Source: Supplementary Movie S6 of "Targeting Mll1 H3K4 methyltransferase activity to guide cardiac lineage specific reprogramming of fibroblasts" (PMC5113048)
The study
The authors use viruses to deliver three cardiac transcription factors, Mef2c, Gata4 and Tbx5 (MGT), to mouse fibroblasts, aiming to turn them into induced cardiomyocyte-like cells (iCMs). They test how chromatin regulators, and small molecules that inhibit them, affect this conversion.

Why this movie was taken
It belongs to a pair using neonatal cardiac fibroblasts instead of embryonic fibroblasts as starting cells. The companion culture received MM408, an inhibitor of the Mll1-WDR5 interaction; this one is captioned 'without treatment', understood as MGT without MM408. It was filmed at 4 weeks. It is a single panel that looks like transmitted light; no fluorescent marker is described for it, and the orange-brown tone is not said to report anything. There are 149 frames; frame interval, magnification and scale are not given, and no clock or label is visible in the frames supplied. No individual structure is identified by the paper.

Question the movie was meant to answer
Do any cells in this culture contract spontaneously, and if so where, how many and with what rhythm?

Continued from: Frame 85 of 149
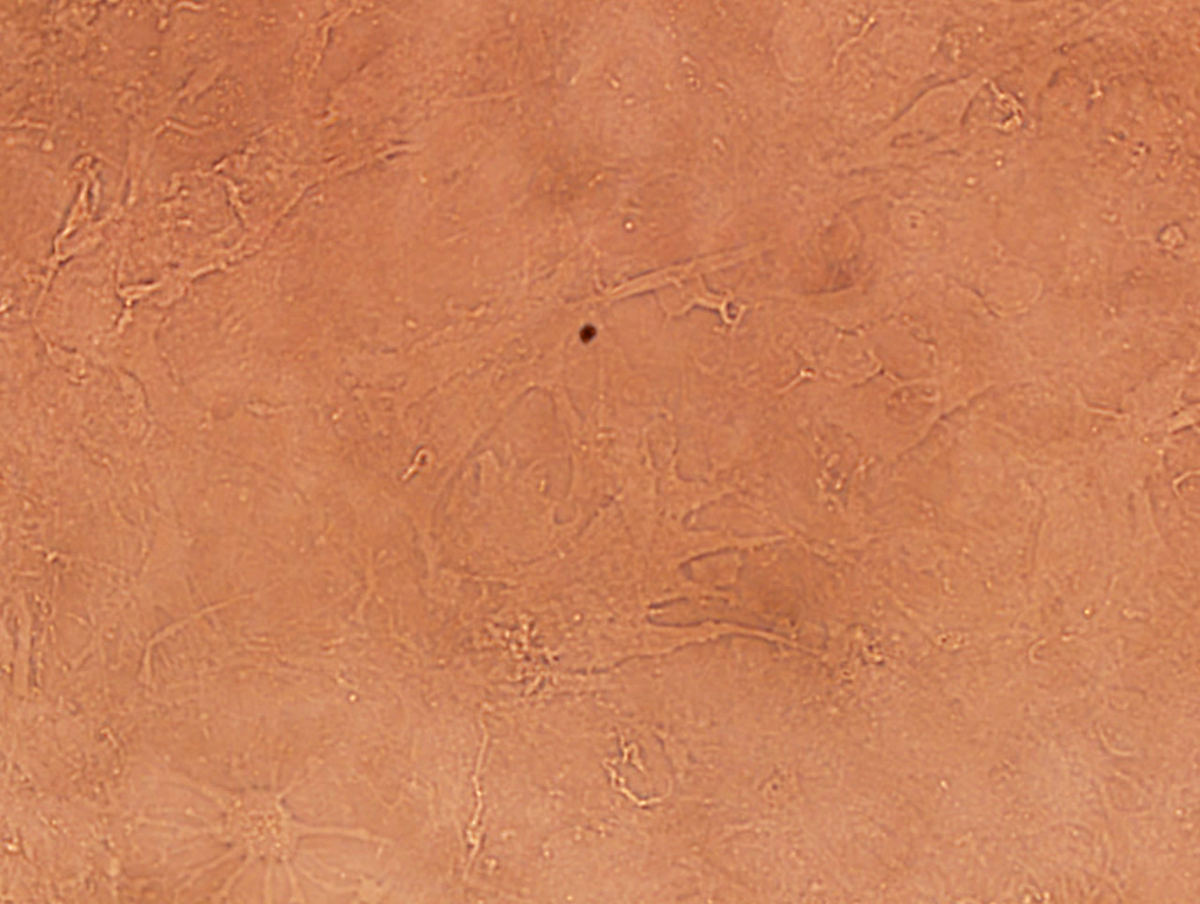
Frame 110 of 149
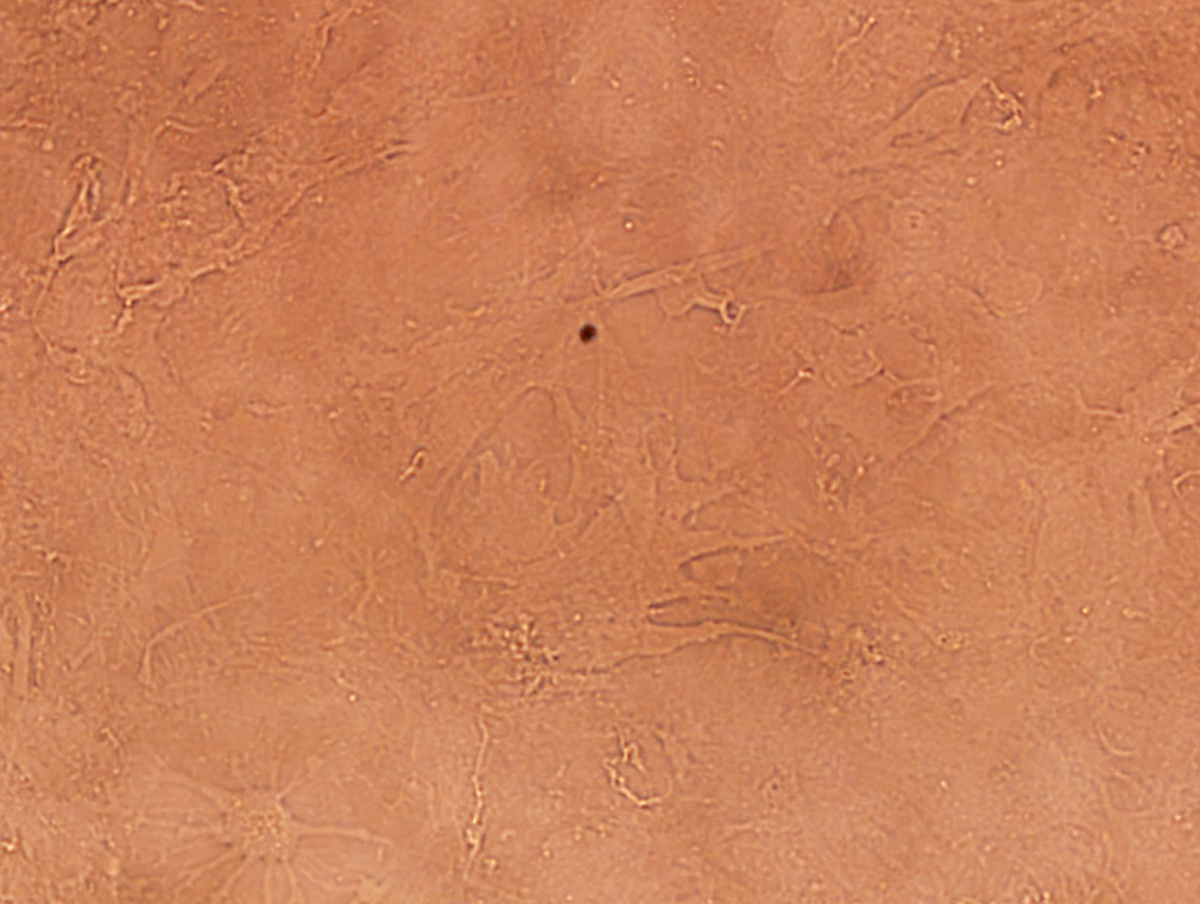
The central group slows markedly, contracting only three times in these twenty-five frames, at about frames 93, 99 and 108. It lies relaxed from about frame 86 to 92 and for much of the time between the later beats, and at frame 110 it has almost returned to resting length. Each contraction still draws the tips in as far as during the faster run, so the contractile machinery is not failing; the trigger is firing less often.

During the rests the tips creep outward a little before the next beat, consistent with slow completion of relaxation as residual tension falls. A pacemaker that depolarises more slowly, or calcium stores that refill more slowly, would lengthen the interval without weakening the twitch, but neither is measured here.

Beside the broad, flat cell, the small looped body continues gradually away from the group and becomes narrower and more tilted. It does not swing with the beats, so it is not a second beating site.

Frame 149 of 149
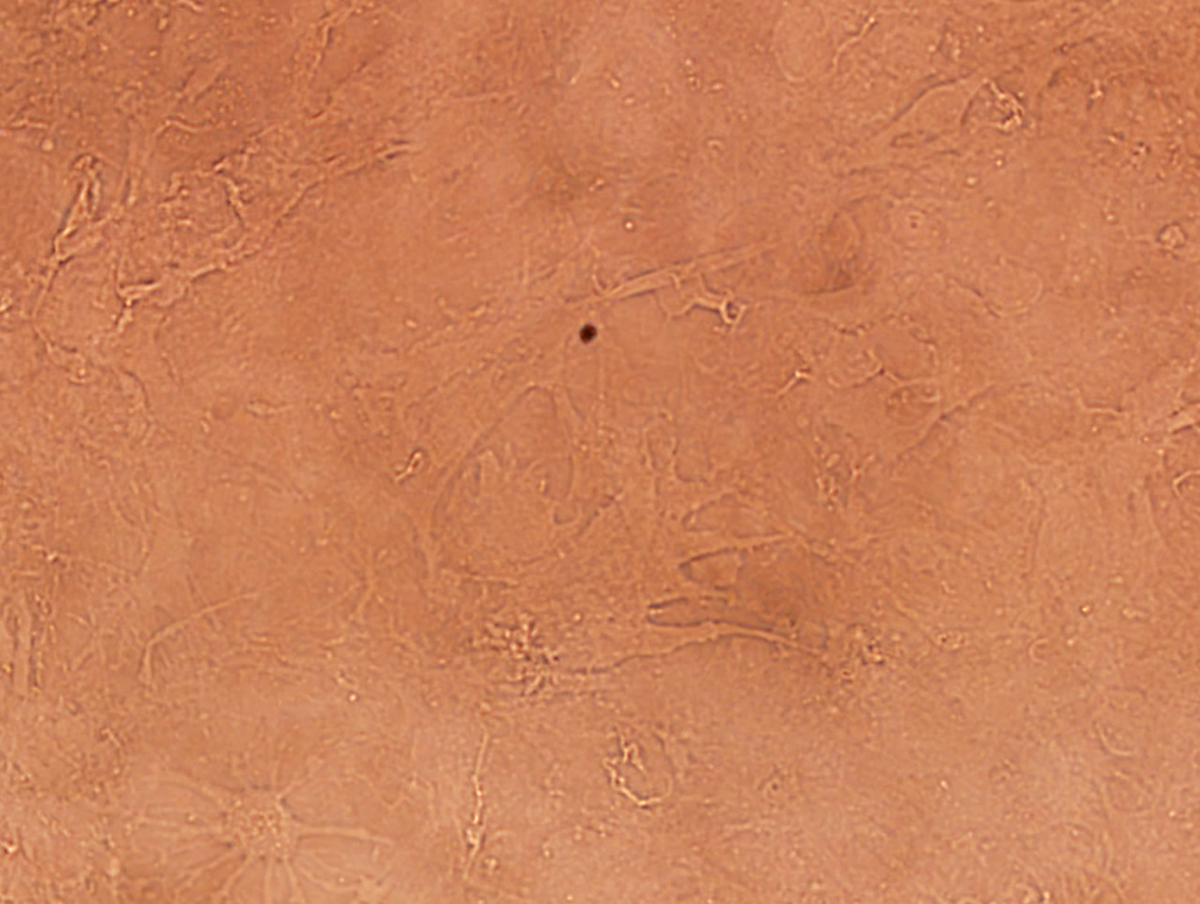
The central group rests until frame 116 and then returns to a faster rhythm that continues to the end. It contracts at about frames 117, 122, 126, 130, 133, 136, 140, 143 and 148, nine beats with intervals shortening from five frames to three or four. At frame 149 it is relaxing from the last one. The beat is thus sustained after the slow stretch, with no clear loss of strength.

The same focus drives every beat: the forked tips and the granular patch they face approach each other, while tissue on the far side of the group follows the tips. No separate rhythm appears elsewhere in the field. This is probably one iCM or a small coupled cluster pulling passive or weakly coupled neighbours.

The small looped body ends narrower and slightly farther from the middle of the sheet, with its stalk end now forked. One branched border in the linked chain also shifts gradually. These one-way changes look like slow remodelling or drift laid over the beat, not part of it.

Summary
Mef2c, Gata4 and Tbx5 have produced at least one spontaneously beating unit in this four-week culture without MM408. The central group of tapered cells contracts and relaxes repeatedly from frame 1 to frame 149. In each beat the forked tips and the granular patch they face move toward each other, closing the gap by about 1-2%, while tissue on the far side of the group follows the tips. Shortening takes about one or two frames and relaxation about two or three. The pull fades through the linked chain of small cells and does not reach the radiating cell or cluster, so most of the sheet is mechanically quiet.

Beating in such cells needs both organised contractile structures and calcium handling (PMC6800441), so the movement implies a functional match between them, although neither is labelled here. In embryonic fibroblasts given the same three factors, beating began around day 12-13 (PMC6800441), so activity at four weeks is plausible.

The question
Yes, cells contract spontaneously, at one focus in this field. I count about 33 contractions in 149 frames. The number of cells in the focus cannot be told: it could be one iCM or a coupled cluster, with neighbours tugged along. The rhythm is irregular. The median interval is four frames, but it ranges from two to eleven: close runs early, pauses around frames 14-20, 55-59 and 86-92, slow beating up to frame 117, then a faster run to the end. A rate per second cannot be given because the frame interval is unknown, and beats this short are coarsely sampled, so very brief ones could be missed.

The MM408 companion movie also beats, in at least two separate areas. One field of each cannot measure the drug's effect on how many cells convert. What this movie does show is that MM408 is not required for beating.

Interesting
The strongest shortening lies in flat, faintly outlined cytoplasm between the forked tips and the granular patch they face. The tapered cells move most but beyond them the tissue is stretched, so they are probably pulled rather than pulling. I am fairly confident of the location, less so of the cells involved. Calcium imaging followed by alpha-actinin and cardiac troponin T staining of the same field would identify them.

The three closest pairs of beats, ending at frames 10, 53 and 83, are each followed by a pause of seven to eleven frames. That resembles a premature discharge resetting or suppressing an immature pacemaker. Confidence is low to moderate, because there are only three cases and the later slow stretch also has long intervals without such a pair. Simultaneous voltage and calcium imaging, with blockers of the pacemaker current or of calcium release, would test it.

The small looped body drifts one way, away from the centre of the sheet, and narrows without following the beat; dozens of other small sites across the field also change slowly. They could be motile processes, retracting fibres or loose remnants. With beats only three or four frames apart, these changes suggest filming slower than video rate. Timestamps would settle the rate, and membrane and viability dyes the identity.

